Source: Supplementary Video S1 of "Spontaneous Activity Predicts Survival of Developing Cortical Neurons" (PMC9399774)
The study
The authors grow primary cortical neurons from newborn (postnatal day 0) C57BL/6 mice on glass microelectrode arrays. They follow the same cells over the second week in culture with electrical recording and live imaging, to study spontaneous activity and cell death.

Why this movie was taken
It is the day in vitro 9 recording, the first time point of a series imaged at 3-day intervals until day 15. No drug treatment is mentioned for it. Neurons were transduced at day 1 with an AAV carrying, under the hSyn1 promoter, the calcium indicator GCaMP6s (green, brighter when calcium rises) and a red nuclear tag, nls-dTomato, which is not shown here. Single panel, widefield fluorescence, 10x water-immersion objective, sampled at 2 Hz; the printed clock runs from 0.0 to 299.5 s. The regularly spaced dark discs are electrode tips (30 µm diameter, 100 µm centre to centre). Scale bar 100 µm. A title text overlays the opening.

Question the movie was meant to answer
What spontaneous calcium activity, if any, do the neurons show at this age, and how is it distributed among cells and over time?

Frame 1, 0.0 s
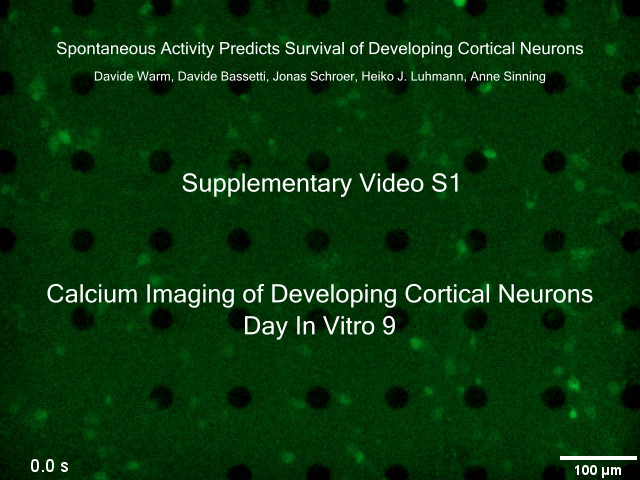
Newborn mouse cortical neurons, nine days after plating, are wiring themselves into a network over a grid of recording electrodes, whose opaque tips make the dark discs. By this age, similar cultures have grown axons and dendrites and are adding glutamatergic and GABAergic synapses; in rat cortical cultures synchronized bursting starts about one week after plating (PMC3447003). A neuron that fires opens voltage-gated calcium channels, with NMDA receptors adding calcium during synaptic drive. GCaMP6s binds that calcium and brightens, then fades over a second or more. It can catch single spikes only under favourable conditions (PMC10060165), so at 2 Hz and low magnification the movie mainly reports bursts. Recurrent excitation can recruit many neurons together, and in developing cortex such activity is known to support survival. The recording therefore asks who is active, how often, and whether cells act alone or as a group.

At this moment a scattered subset of neurons stands out from a diffuse haze, which probably combines out-of-focus neurites, cells and background fluorescence. One frame cannot tell whether these somata are mid-transient, hold high resting calcium, as stressed cells can, or simply express more indicator, so whether the network is at rest or in a burst stays open. Neurons at low calcium may be nearly invisible, so the visible cells probably undercount the population.

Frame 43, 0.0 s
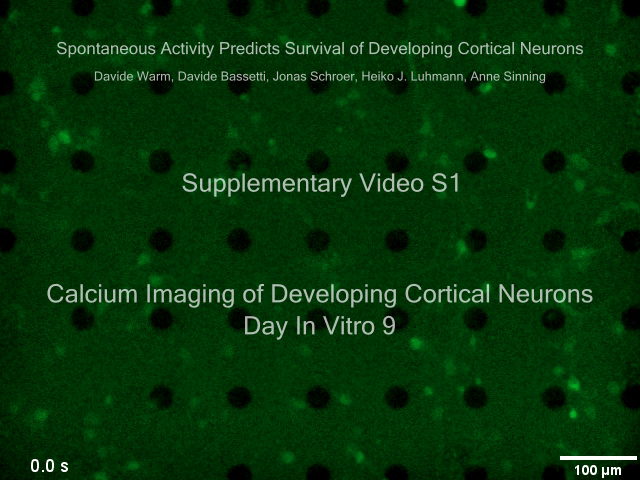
The neurons have not advanced in biological time: the clock still reads 0.0 s, and the same cell bodies keep the same GCaMP6s brightness while only the title fades. This is most likely the first recorded frame held under the title, so the unchanging signal is not evidence that the neurons are silent or that their calcium is stable.

The bright somata therefore remain unexplained. A cell caught in a burst should dim over the next second or few once the clock runs, as calcium is pumped out and the indicator releases it, whereas a cell with high resting calcium or strong indicator expression should stay bright.

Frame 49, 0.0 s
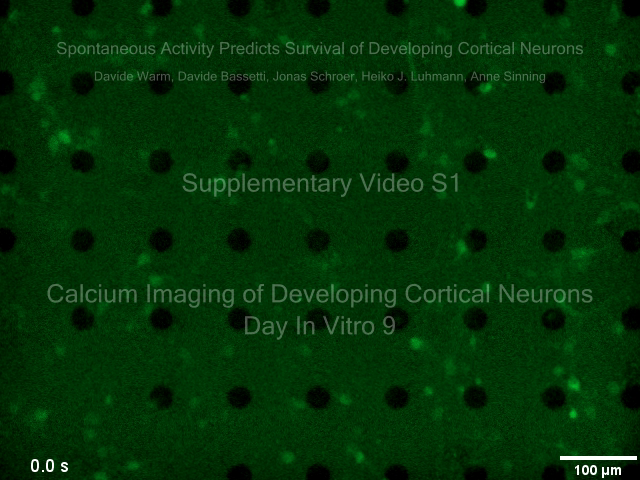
The neurons have still not moved forward in time: the clock remains at 0.0 s, and the same somata show the same GCaMP6s brightness while the title continues to fade. Nothing about firing, calcium clearance or synchrony can be read from this interval, and the bright cells remain unexplained until recorded time starts to run.

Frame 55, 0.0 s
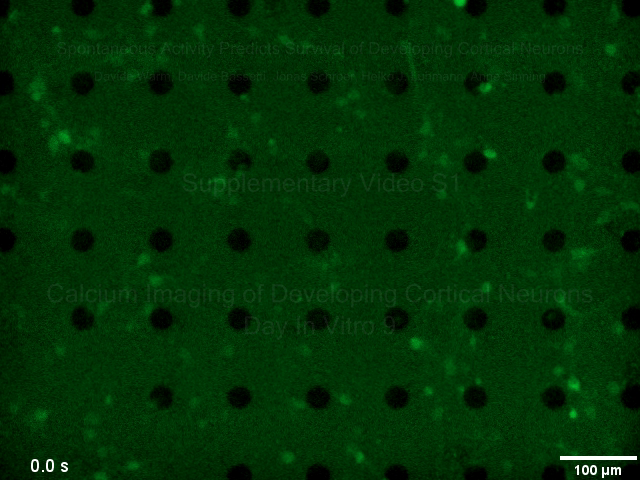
The neurons are still held at the same recorded instant: the clock reads 0.0 s and every soma keeps its GCaMP6s brightness, so this interval says nothing about firing, calcium clearance or synchrony.

The nearly vanished title does let the starting state be read across the whole culture. The cells it covered are mostly dim, with no hidden group of strongly lit neurons, but a few dozen somata spread over the whole culture stand moderately above the haze. A still instant cannot separate a resting network from one part-way through the rise or fall of a shared event. The visible somata are unevenly spread, some in loose clusters and others alone, with stretches of the electrode grid nearly empty. Those stretches may hold few neurons, or neurons whose calcium or indicator level is too low to show; a network burst that lit up cells there would favour the second explanation.

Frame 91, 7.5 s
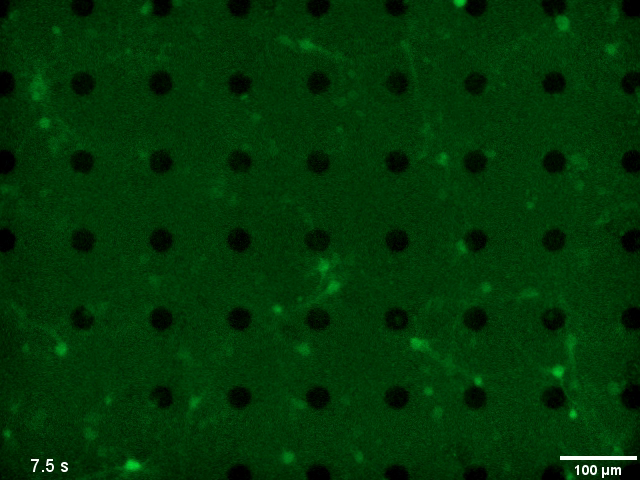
The neurons are active, and calcium passes through two phases. Over the first 3 s, about three dozen somata dim together, including a bright one between the upper-left cluster and the nearest electrode and several cells beside electrodes, as expected when firing stops and calcium is pumped out. The cluster itself hardly changes. The opening was therefore probably the falling phase of a multicellular burst.

From about 4.5 s, a largely different, scattered group brightens: cells near the central electrodes, one at lower left, one at the bottom edge and several at lower right. Their signal builds in two steps, near 4.5 to 5.5 s and again by 7.5 s, suggesting repeated firing that accumulates calcium. Neurites now show in several, consistent with calcium rising in processes too. At least one lower-right soma fades and then rises again, so the groups overlap. Near-simultaneous rises in distant cells suggest shared synaptic drive, though coincidence is possible. Some cells barely visible before were evidently just low in calcium, while a few steady somata probably differ in resting calcium or indicator level.

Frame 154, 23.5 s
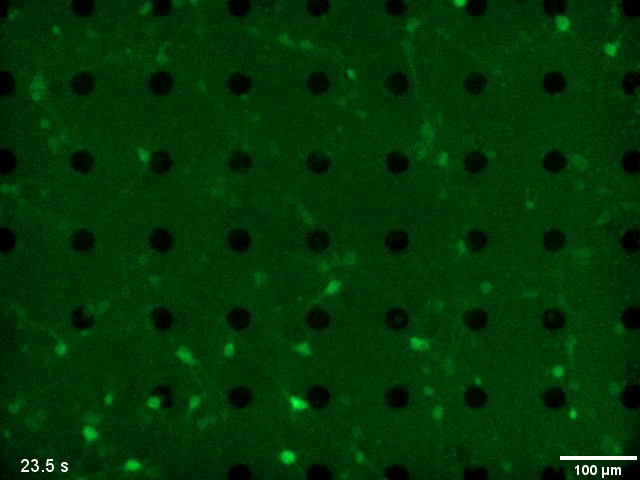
The neurons fire together and then recruit others in staggered local groups. Between 7.5 and 9 s several dozen cells step up almost at once: the central and lower-right cells brighten further, joined by the upper-left cluster with its neurites, the upper neuron, the bottom-edge cell and one near the upper-right corner. A joint rise across most of the culture suggests shared synaptic drive. Most of these cells hold their calcium for over 10 s.

Recruitment then becomes sequential. Between 12 and 16 s several previously faint lower-left somata light up, a neuron between electrodes joins by about 20.5 s and another, beside an electrode, flares by 22 s, while the upper-left, central and lower-right cells fade.

Axons conduct in milliseconds, so these delays of seconds do not fit one network burst. Separate local circuits, or weak synapses that need to build up drive, are more likely. Several lower-left somata stay bright for over 7 s, longer than GCaMP6s decay alone would explain, so firing or calcium entry probably continues. The upper-right cell peaks, dims and peaks again, consistent with repeated bursts of its own.

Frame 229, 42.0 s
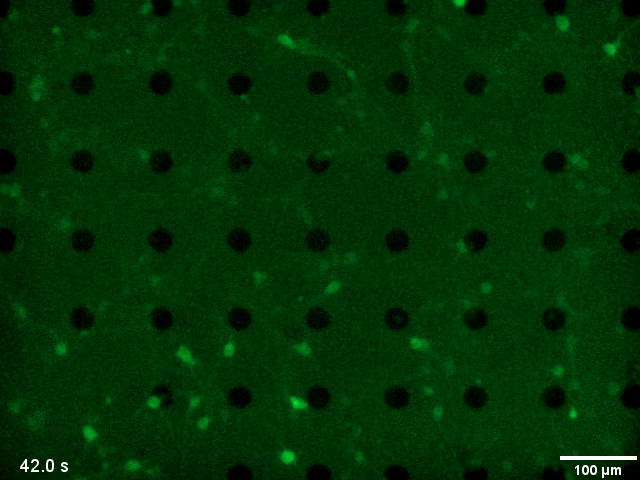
The network settles into sparse, asynchronous activity: individual neurons switch on and off against a dimming background of earlier responders, with no population burst. A lower-left neuron rises by 26.5 s and stays bright to the end, while one farther up the left side flares around 29.5 s and falls within about 3 s. At the left edge, another soma climbs to a peak near 32.5 s. It fades by 36 s, as does the neighbour at the other end of a visible process, which had been bright since before this interval. The pair may be synaptically connected, but the process could simply pass by. At 42.0 s an upper neuron brightens along with a long neurite, consistent with spikes opening calcium channels in the process as well as the soma.

Several lower-left and bottom-edge somata stay bright throughout. Most of them were faint before about 12 s, so high resting calcium or strong indicator expression cannot explain their brightness. Continued firing, or slow removal of a large calcium load, fits better.

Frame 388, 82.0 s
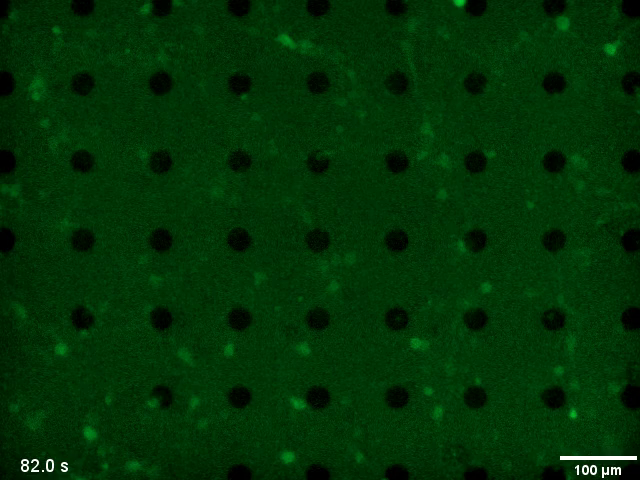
The lower-left neurons are slowly coming down from their earlier activity, and only a small shared event interrupts the decline. The soma overlapping an electrode dims by 49.0 s, a neighbour below it fades mainly between 55.5 and 68.5 s, and the elongated cell above declines gradually to 82.0 s. Bleaching may contribute, but these unequal rates, with the haze and some other somata holding steady, argue that calcium is falling.

GCaMP6s itself unbinds within seconds, so a fall over tens of seconds probably reflects firing that tapers off, or mitochondria slowly releasing calcium they buffered during activity.

Brief events still occur. The upper neuron's long neurite loses its signal by 49.0 s, while its soma stays visible. Right of centre, one soma flares repeatedly, most clearly at 62.5 and 72 s. At about 64 s a neuron near the right edge lights up with its long process, as do a soma just above that flaring cell, one at the top-left corner and another in the upper left. They are hundreds of micrometres apart and mostly fade within 2 to 4 s, so a weak shared drive is likely, though chance is possible.

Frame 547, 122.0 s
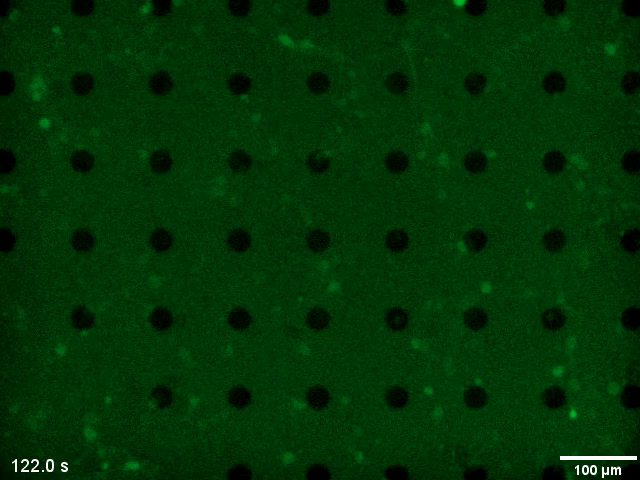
A distributed set of neurons fires a brief burst, then the network returns to sparse, low activity. By 84.5 s, the neuron near the right edge that flared at 64 s lights up again with its long neurite. A soma right of centre, another beside an electrode with its own process, one at the top-left corner and fainter cells across the upper half rise with them, about 30 sites in all, up to 800 µm apart. The signal peaks at 85 to 86.5 s. Most cells lose half of it in 2 to 3 s, the right-edge cell in about 7 s, and all are near baseline by 95.5 s. This was probably a short burst with calcium quickly cleared, unlike the slow falls described earlier. Shared synaptic drive is likely, but who fired first is unresolved.

Across the lower half, many somata keep dimming through 122.0 s. Others, including the small lower-right soma, stay bright, so uniform bleaching cannot explain it all; firing is probably tapering off. At 119.5 s the upper neuron fires strongly with its neurite, and by 122.0 s a soma just below the upper-left cluster brightens with little change in that cluster, consistent with each firing on its own.

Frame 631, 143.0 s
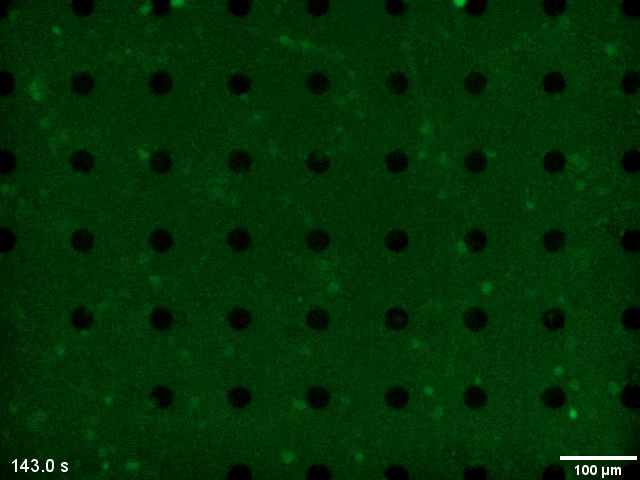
The network stays in its low, asynchronous state, with single neurons switching on while earlier responders finish. The soma below the upper-left cluster stays bright to 125.5 s and falls most of the way by 128.5 s, while the cluster changes little. That fits a burst confined to one cell, followed by calcium extrusion and uptake into stores. The upper neuron and a soma near the upper-right corner also fade, without the cells around them responding.

By 139.0 s, a soma touching an electrode in the upper left brightens and is still elevated at 143.0 s. A neuron at the top edge, roughly 200 µm away, rises at about the same time. Shared input is possible, but two cells are too few to exclude coincidence.

Many lower-left somata dim further, and the haze weakens too. The haze had risen over the preceding 40 s, however, so it does not follow the steady decline that bleaching would give, and falling activity remains the better reading. The small lower-right soma still barely changes, which favours high resting calcium or strong indicator expression in that cell over repeated bursting.

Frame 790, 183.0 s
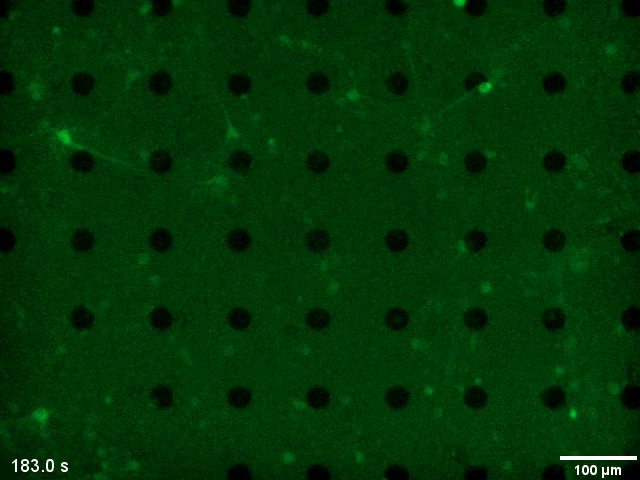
After more than 30 s of near silence, a scattered subset of neurons becomes active together, in an event as widespread as the one near 84.5 s. Through 176.0 s almost nothing new fires. The top-edge neuron fades, and the soma touching the upper-left electrode lingers with small fluctuations, so that pair soon diverged.

By 183.0 s, at least six neurons are lit: several across the upper half, spanning more than 500 µm, and one far away at lower left. Several fill long processes, as expected when spikes open calcium channels along neurites. All were dark at 182.0 s, so they rose within about 1 s of one another; shared synaptic drive is likely, but which fired first is unresolved. Several, including the bright upper-left soma beside an electrode, were among the cells dimming at the very start, so this group has probably fired together before.

Most of these cells were nearly invisible beforehand, confirming that responsive neurons here can rest at low calcium. The upper-left cluster and small lower-right soma barely respond, so steady brightness is a poor guide to activity. The soma may be overloaded with calcium or strongly expressing GCaMP6s, while the cluster was active at 8.5 s and may belong to another circuit.

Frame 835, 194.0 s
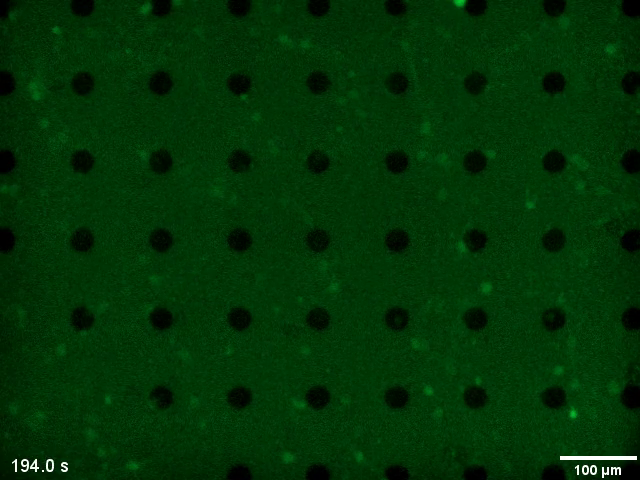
The network completes a short, widespread burst and falls quiet together, which strengthens the case for shared synaptic drive. Recruitment was still growing at 183.0 s. By 184.5 s more cells join: a large neuron near the right edge with its processes, about 80 µm from the one that fired at 84.5 s, others along the top and left, and one at the bottom edge. Most of the somata and neurites lit earlier are still bright then. The lag of up to 1.5 s suggests excitation building through weak recurrent synapses.

Most responders drop sharply by 186.5 s and are near baseline by 189.0 s; the bright upper-left soma lags slightly. This fall is about as fast as calcium extrusion and GCaMP6s unbinding allow, so firing probably stopped abruptly through synaptic depression, calcium-activated potassium currents or inhibition. No new event appears through 194.0 s, consistent with recovery from the burst. The small lower-right soma and the upper-left cluster again barely change.

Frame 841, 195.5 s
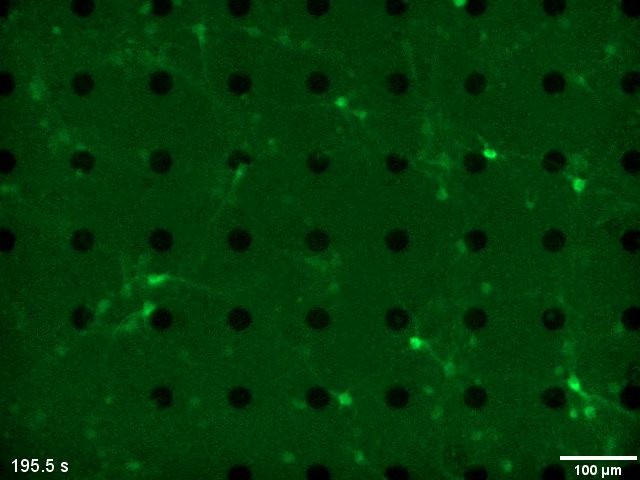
The network fires its clearest population burst so far, only about 10 s after the last one. At 194.0 s these neurons are quiet. By 195.0 s, distant groups have risen together on the left, right and lower parts of the culture, and by 195.5 s most are brighter still. Somata higher up and between the groups join or strengthen in that last half second, several with long processes filled by calcium.

Near-simultaneous onset across roughly 600 µm fits fast axonal conduction and recurrent glutamatergic excitation better than slow diffusion or a calcium wave passing between cells. The origin is unresolved at 2 Hz, and the later rises could reflect weaker drive or simply slower GCaMP6s signals. Most of the strongest responders of the previous burst stay dark here, while many cells that now fire strongly had been silent then. The short gap therefore does not show that the same neurons recovered within 10 s; the earlier set may be refractory, or the two sets may be separately driven.

I called the network only partly coupled; its coupling now looks broader but divided, and the small lower-right soma and upper-left cluster still barely respond while neighbours of that soma light up.

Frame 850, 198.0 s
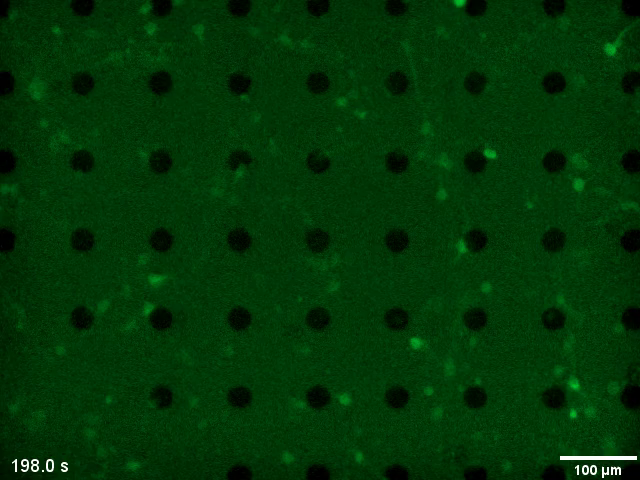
The burst is ending in most of its early participants while a few neurons fire late. By 196.5 s many of the brightest cells are already dimming, and by 198.0 s most are far down, with their long processes gone from view before their somata. Thin neurites have more membrane per volume, so pumps probably clear their calcium faster; small residual signals there also fade into the haze sooner.

Against this fall, a soma beside an electrode right of centre lights up with its process by 196.5 s, and cells at upper left and the right edge also strengthen. The neuron near the upper-right corner becomes bright, with a long neurite, only by 198.0 s. I suggested slow GCaMP6s might explain late rises, but a delay of over 2 s makes late firing more likely. Weak or multi-step synaptic drive could recruit these cells, though independent firing is possible for the last one. The small lower-right soma stays bright as its neighbour fades.

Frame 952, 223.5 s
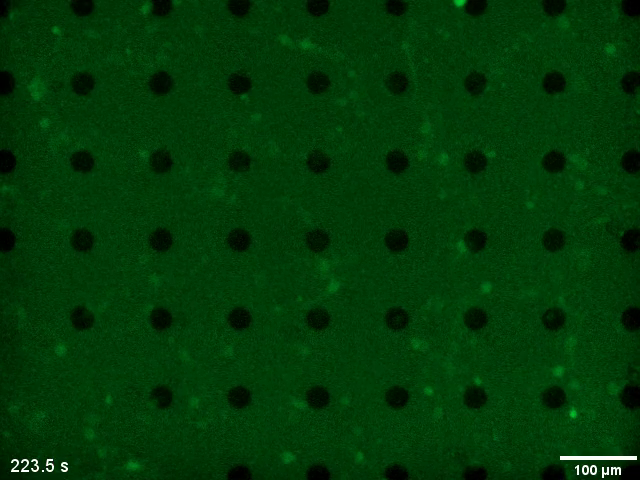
The network falls silent after the burst and stays quiet for about 20 s. By 202.5 s the late-firing neurons have dropped too: the soma beside the electrode right of centre is much dimmer, and the neuron near the upper-right corner has lost its neurite signal. Their late activity was therefore brief, and their calcium was cleared within a few seconds, like that of the earlier participants.

No population burst appears through 223.5 s. The previous two came only about 10 s apart, but largely through different neurons, so they do not show how quickly one set recovers. Synaptic depression or calcium-activated potassium currents could still be holding both sets down. A recovered network may also need enough spontaneous firing to coincide before recurrent excitation takes off.

By 223.5 s a few neurons brighten modestly, including one at upper centre with its process and two neighbours near the centre; these may be isolated firing or weak shared input. The small lower-right soma stays bright throughout, again favouring high resting calcium or strong indicator expression.

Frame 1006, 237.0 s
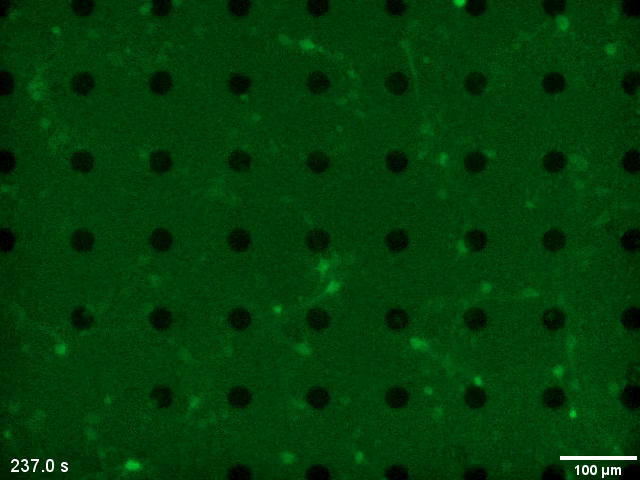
The network fires again as a distributed group, after a weaker rehearsal by the same cells. At 224 to 226 s about a dozen neurons brighten together: the central pair, the upper neuron, and cells at lower left, lower right and the bottom edge. They fade within a few seconds, so the modest rise at 223.5 s was the start of a small shared event. Nearly all of these cells then fire in the larger event.

That event begins by 235.0 s in the bottom-edge neuron and one at lower right. Between 236.5 and 237.0 s the central pair follows with the processes around it, as do cells below and to either side, somata at lower left and the neuron near the upper-right corner. Responders more than 700 µm apart rise within about 2 s, again favouring shared synaptic drive. The two early cells may lead it, though one event cannot prove this, and the burst may still be growing. Few of these neurons belonged to the bursts at 183 to 184.5 s or 195.5 s, so a different set is now active.

A weak event followed by a stronger one suggests that excitability in this set is rising, and the haze, probably partly out-of-focus neurites, has brightened too. The small lower-right soma again does not follow its network.

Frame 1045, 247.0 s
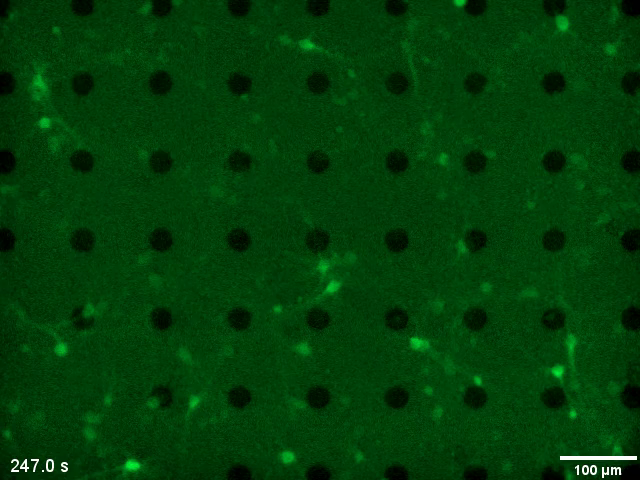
The network fires, falls quiet and then re-engages many of the same neurons in a slower, longer event. The burst at 237.0 s was not still growing, as I had suggested: its responders are dimmer by 238.5 s and near baseline by 240.0 s. A few somata begin to recover by 241.5 s. The central pair, lower-left and bottom-edge cells and the neuron near the upper-right corner brighten by 244.0 s, and most stay bright to 247.0 s. A rise sustained over 3 to 5 s probably reflects repeated firing, with calcium added faster than it is cleared, perhaps through lasting NMDA-receptor drive.

Recruitment also widens. A right-side neuron fills a long process, and a soma overlapping an electrode at left joins only by 247.0 s. The upper-left cluster, barely responsive in the short bursts, now brightens with the soma below it by 243.5 s, alongside the same partners as at 8.5 s. It is therefore connected, but to this set of neurons rather than the one that fired at 183 and 195.5 s. The small lower-right soma still does not follow.

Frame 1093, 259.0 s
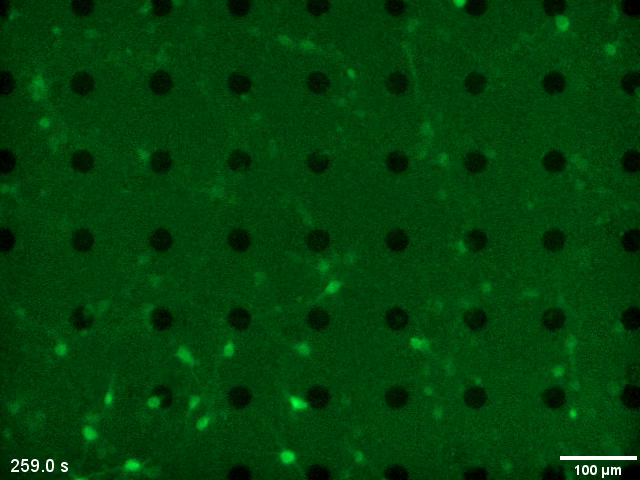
The network's long event winds down while a lower-left group is recruited one neuron after another. The elongated cell there strengthens by 249.0 s, two somata farther left by 250.5 s, the soma overlapping an electrode and a nearly invisible neuron to its right by 253.0 s, and another beside an electrode flares by 256.5 s. A last cell lights up by 259.0 s among the earlier ones, so this is not a simple wavefront. Meanwhile the upper-left cluster, upper neuron and right-side cells fade.

Most recruits stay bright, which suggests continued firing. Such long delays probably reflect slowly accumulating excitation, perhaps through NMDA or metabotropic glutamate receptors, or extracellular potassium, acting on cells with different thresholds.

The same neurons lit up between 12 and 27 s in nearly the same order, after a similar joint rise in the central, upper and lower-right cells. A repeated order argues that connections or stable thresholds set it, rather than chance. Their recovery also shows that the indicator still works, so their long decline was mainly falling calcium.

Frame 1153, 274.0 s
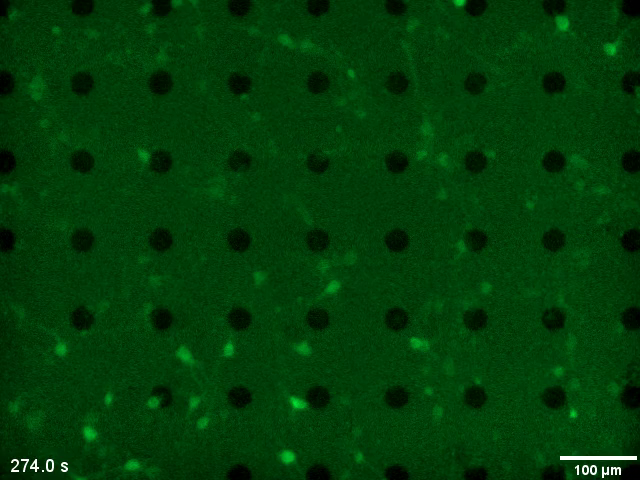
The lower-left neurons leave their prolonged activation slowly and unevenly, and no new population burst forms. Recruitment ends almost at once: by 261.0 s one more soma above the group brightens, along with fine processes among the lower-left cells, and the calcium signal then mostly declines. The elongated cell and the soma overlapping an electrode are clearly dimmer by 274.0 s, while two upper members of the group hold much of their signal.

After the short bursts, cells fell to near baseline in 2 to 5 s, so clearance there is fast enough. A decline lasting more than 10 s therefore probably reflects firing that tapers, or calcium returning from mitochondria loaded during the long event, as I suggested for the earlier slow fall in this region.

Elsewhere, the soma beneath the upper-left cluster fades, while a soma beside an electrode to its right and the neuron near the upper-right corner are brighter by 274.0 s. They are too few and too far apart to show coordinated firing.

